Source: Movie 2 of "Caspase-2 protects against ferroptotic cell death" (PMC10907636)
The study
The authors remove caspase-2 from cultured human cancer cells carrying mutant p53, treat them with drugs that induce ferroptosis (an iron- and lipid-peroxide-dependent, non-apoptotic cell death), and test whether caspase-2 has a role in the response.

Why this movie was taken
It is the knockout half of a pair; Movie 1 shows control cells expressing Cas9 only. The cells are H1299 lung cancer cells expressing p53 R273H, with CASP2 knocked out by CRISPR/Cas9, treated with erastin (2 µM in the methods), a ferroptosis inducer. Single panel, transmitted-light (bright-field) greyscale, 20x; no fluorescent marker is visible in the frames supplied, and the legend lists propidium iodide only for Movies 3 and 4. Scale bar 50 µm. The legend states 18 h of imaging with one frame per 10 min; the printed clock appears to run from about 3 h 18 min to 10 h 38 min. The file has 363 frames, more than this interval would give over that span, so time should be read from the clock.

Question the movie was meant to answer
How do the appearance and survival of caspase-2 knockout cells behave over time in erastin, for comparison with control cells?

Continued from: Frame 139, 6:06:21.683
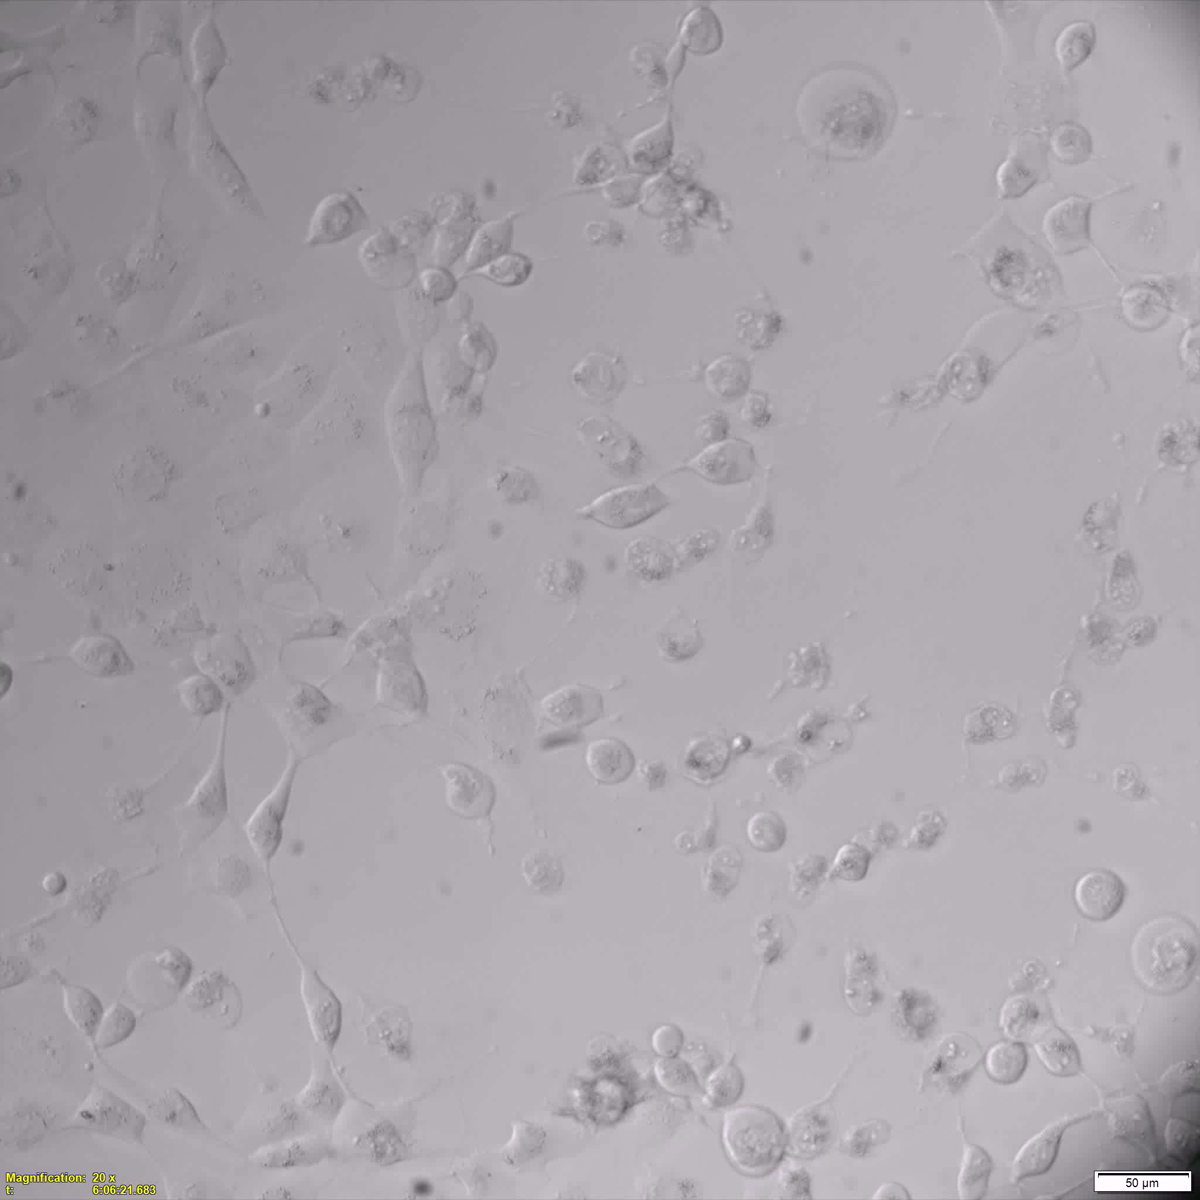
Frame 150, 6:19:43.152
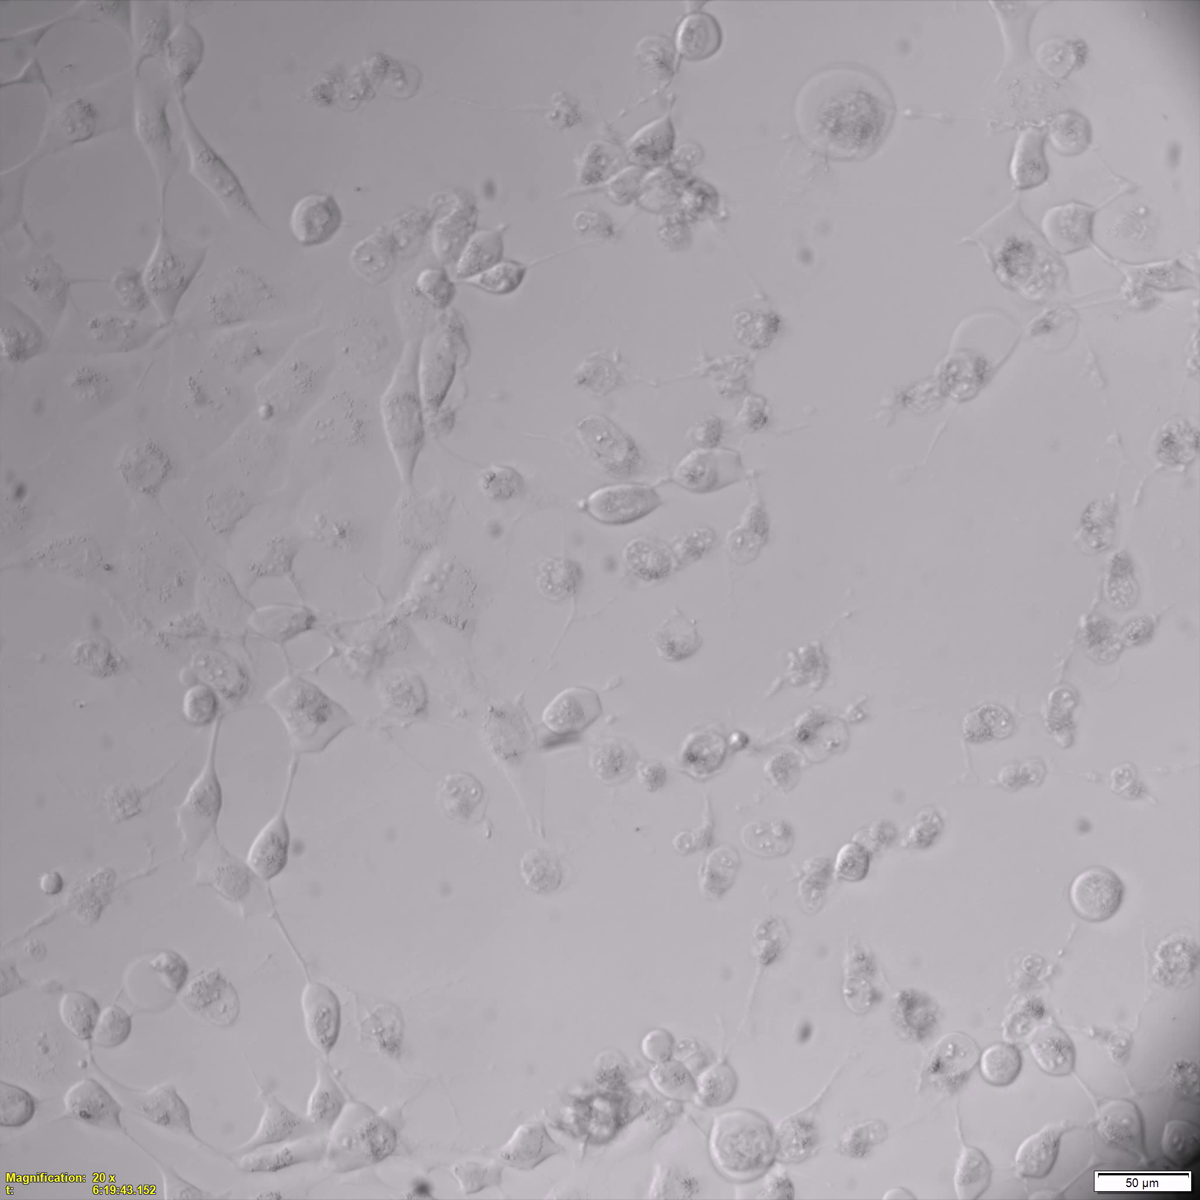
Apparent rupture is now overtaking recruitment in the cleared areas, while the remaining left sheet supplies new collapsing cells. Separate rounded cells in the centre and lower half lose their smooth margins and become granular, as does the tethered lemon at the left. A thick cell at the lower edge of the sheet first frees itself into an oval, then turns granular near the end, repeating the sequence of adhesion loss followed by probable membrane failure.

At the right edge, the large sphere with the clear periphery loses that zone and leaves a granular body. Its fluid-filled bleb was therefore short-lived, unlike the still unchanged haloed cell near the top; similar outlines need not mean equal membrane stability.

In the upper left, a flat cell draws into a tethered kite shape, and the teardrop nearby loses its point and becomes spherical. Caspase-2-deficient cells still enter collapse asynchronously, probably because their antioxidant reserves or iron loads differ. Survival relative to controls remains untested here.

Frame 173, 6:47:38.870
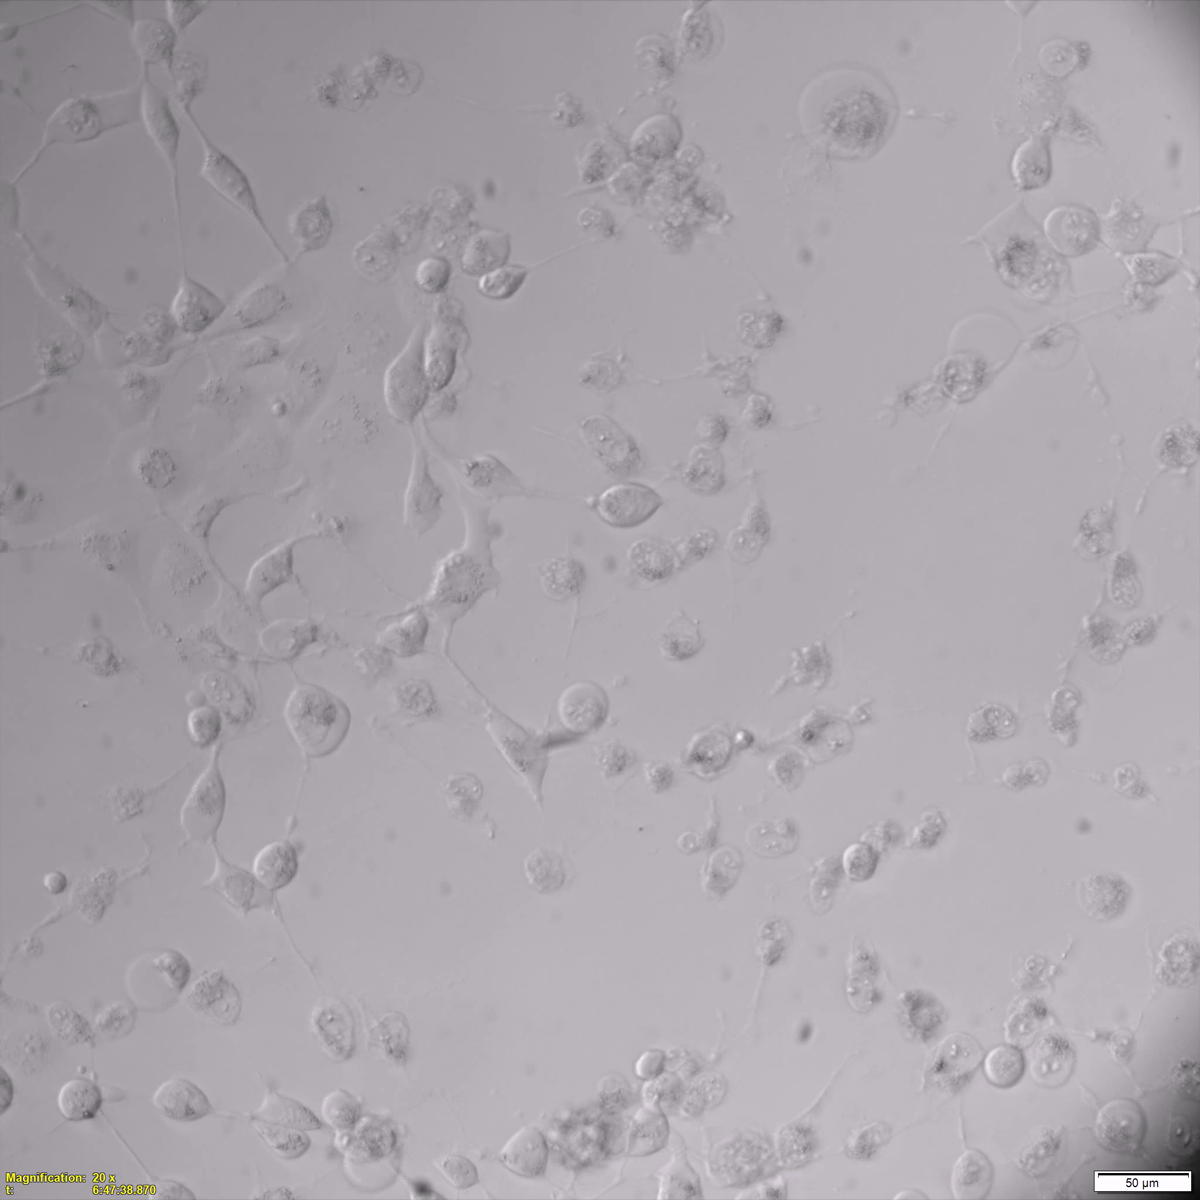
The remaining left sheet is now breaking up into a network of contracting cells. Below the paired spindles, a flat cell narrows into a teardrop, the broad granular cell beside it gathers into a thick body with long arms, and a neighbour draws into an arch. These changes build gradually over the 28 minutes, as expected if cortical tension slowly overcomes weakening adhesions. Cells that collapsed earlier move on: one of the paired spindles becomes a plump pear shape, and the polygon below fills out into a smooth teardrop.

Rupture is more abrupt. The isolated sphere on the right turns granular in the first half, the one in the upper left only near the end. In the central touching pair, one cell becomes granular while its partner stays smooth and broadens, so damage, if it passes between neighbours, does not promptly kill them. The haloed cell near the top keeps its outline, but its rim has become much fainter than when it first rounded, perhaps because its contents are slowly thinning out. Without caspase-2, the flat reserve is now confined to thin cells in what is left of the left sheet.

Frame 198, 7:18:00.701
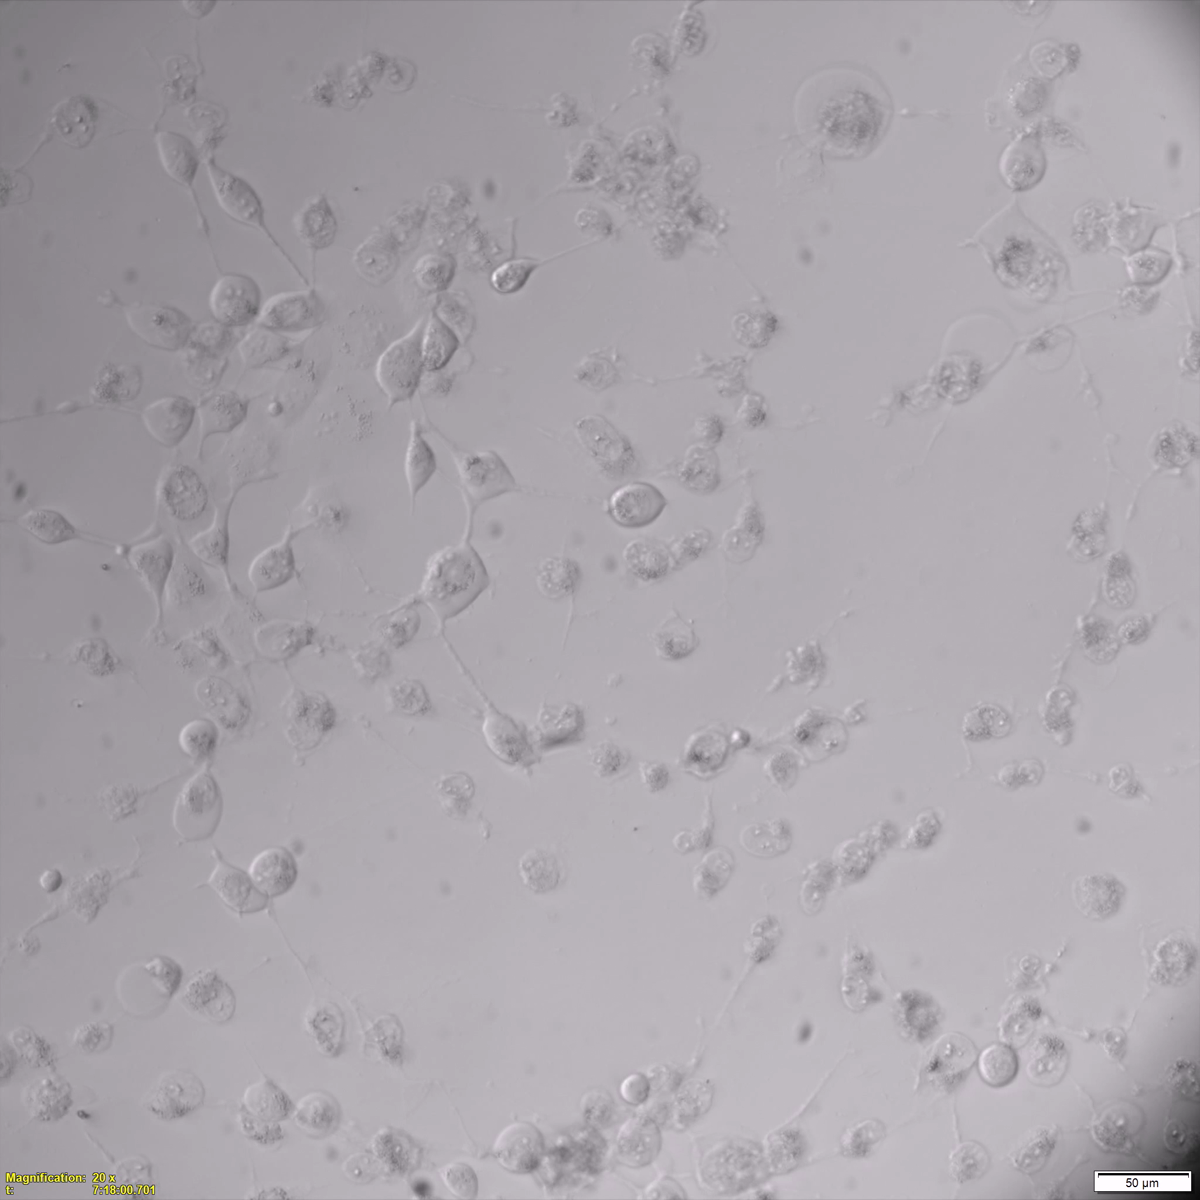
The last attached part of the left sheet is now collapsing, and the cells that detached before it are failing. Thin cells that were still spread there draw gradually into triangles, teardrops and spindles, leaving bare substrate between them. The teardrop at the sheet's upper edge rounds into a smooth sphere, probably as adhesions release and cortical tension takes over.

Failure remains abrupt and scattered. The sphere beside the long tethered spindle turns granular early, the large smooth teardrop in the lower left keeps its margin until about midway and then shrivels within minutes, and a lemon-shaped cell beside the thick, long-armed body bulges before becoming granular near the end. That bulge fits water entry just before membrane rupture.

The spindle outlasts its failed neighbour, filling into an oval, so contact again does not force prompt lysis. The refractile central oval also persists, and the haloed cell near the top holds its shape with a pale rim. Without caspase-2, almost every cell has now entered collapse.

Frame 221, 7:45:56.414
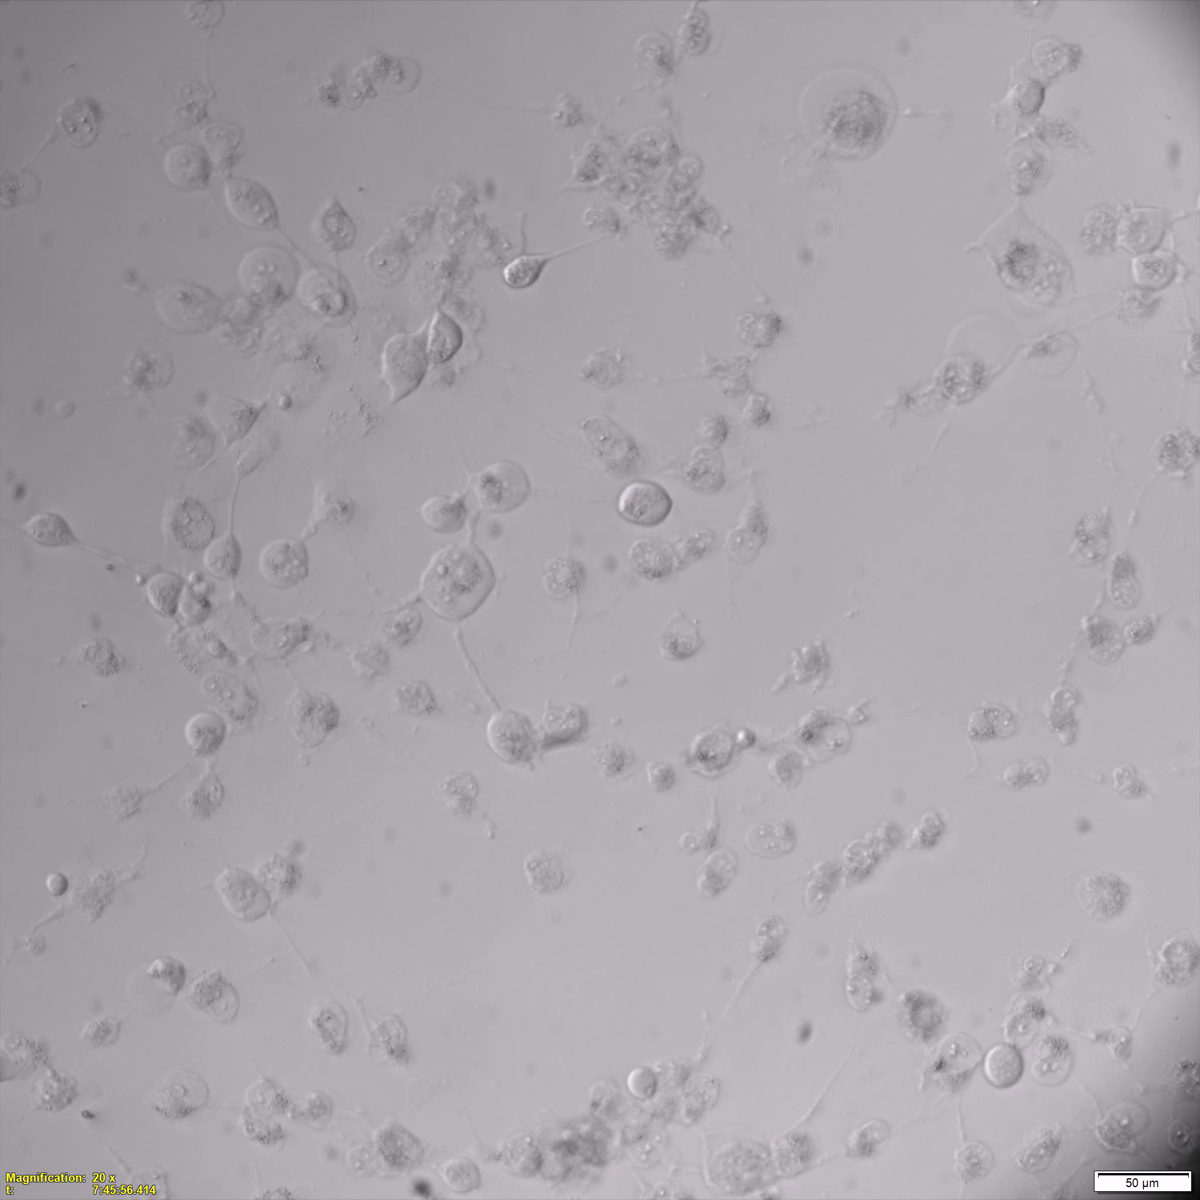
The last survivors are now mostly rounding and swelling, and several rupture. At the upper edge of the former left sheet, a smooth sphere widens steadily and its granules and clear vacuoles separate from a pale periphery, while its neighbour rounds up and develops the same pale margin. The thick, long-armed body and the angular cell above it also fill out. This gradual dilution of the contents favours water entry through a leaky but still closed membrane.

Failure remains quicker: a cell just below that pair rounds, then becomes granular within a few minutes, and the sphere of a touching pair lower down fails while its angular partner rounds. A spindle near the thick body draws into a teardrop, then an oval, as its tether goes. Late on, a contracted cell on the left puts out several round blebs, probably where membrane has lifted from weakened cortex.

The refractile central oval still persists, now rounder. The haloed cell keeps its size, but its rim has lost most of its earlier contrast, so it may be a leaking ghost and not a survivor. Without caspase-2, few cells remain unruptured.

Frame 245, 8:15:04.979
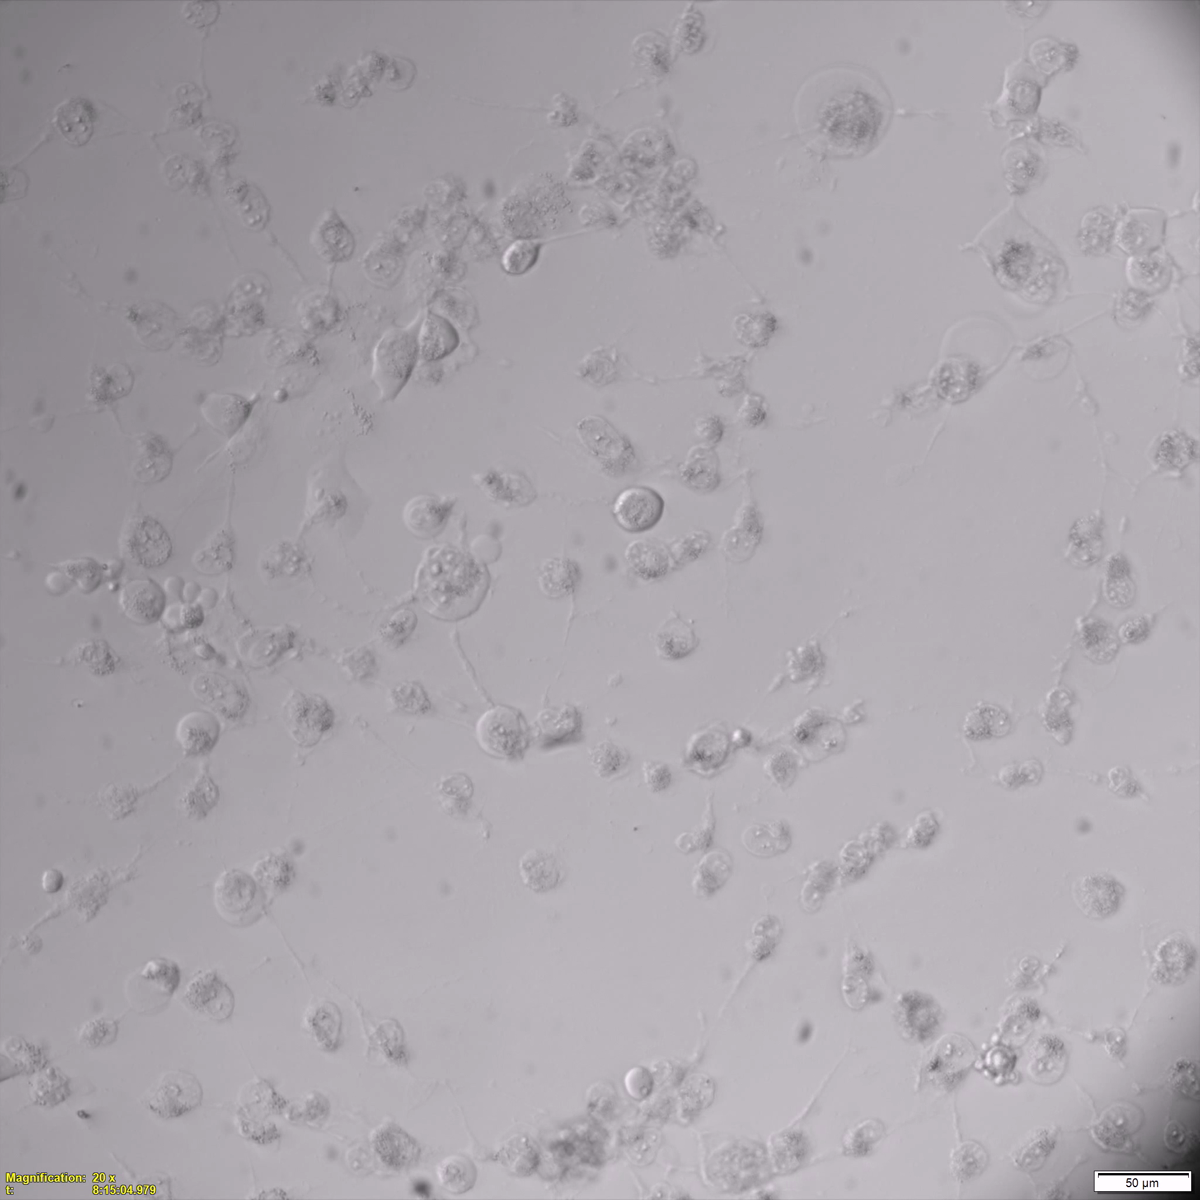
The few remaining intact cells are now failing, some by shedding blebs rather than by one abrupt fading. In the upper left, the sphere with the pale periphery becomes granular within the first several minutes, while its similarly swollen neighbour holds until near the end. A cell beside the thick body also loses its clear periphery late. This supports swelling as a prelude to rupture, with variable delay.

The blebbing cell on the left builds a cluster of clear, round blebs, the tethered teardrop nearby breaks into lobes, and a smooth sphere at lower right becomes a knot of refractile blebs. Membrane is probably detaching from the cortex under internal pressure; apoptotic blebbing cannot be excluded by bright-field alone.

A smooth two-lobed body appears beside the refractile teardrop between two frames, so it has probably drifted in. It sinks into a flat, low-contrast layer with scattered granules over the next minutes. That could be rupture, but it spreads outward where the remnants shrink, so a floating cell or pair may instead be settling and reattaching. Two cells in the lower left and centre round up and widen. The central oval and teardrop pair persist, so caspase-2 loss leaves only scattered late survivors; the pale haloed body is probably not one.

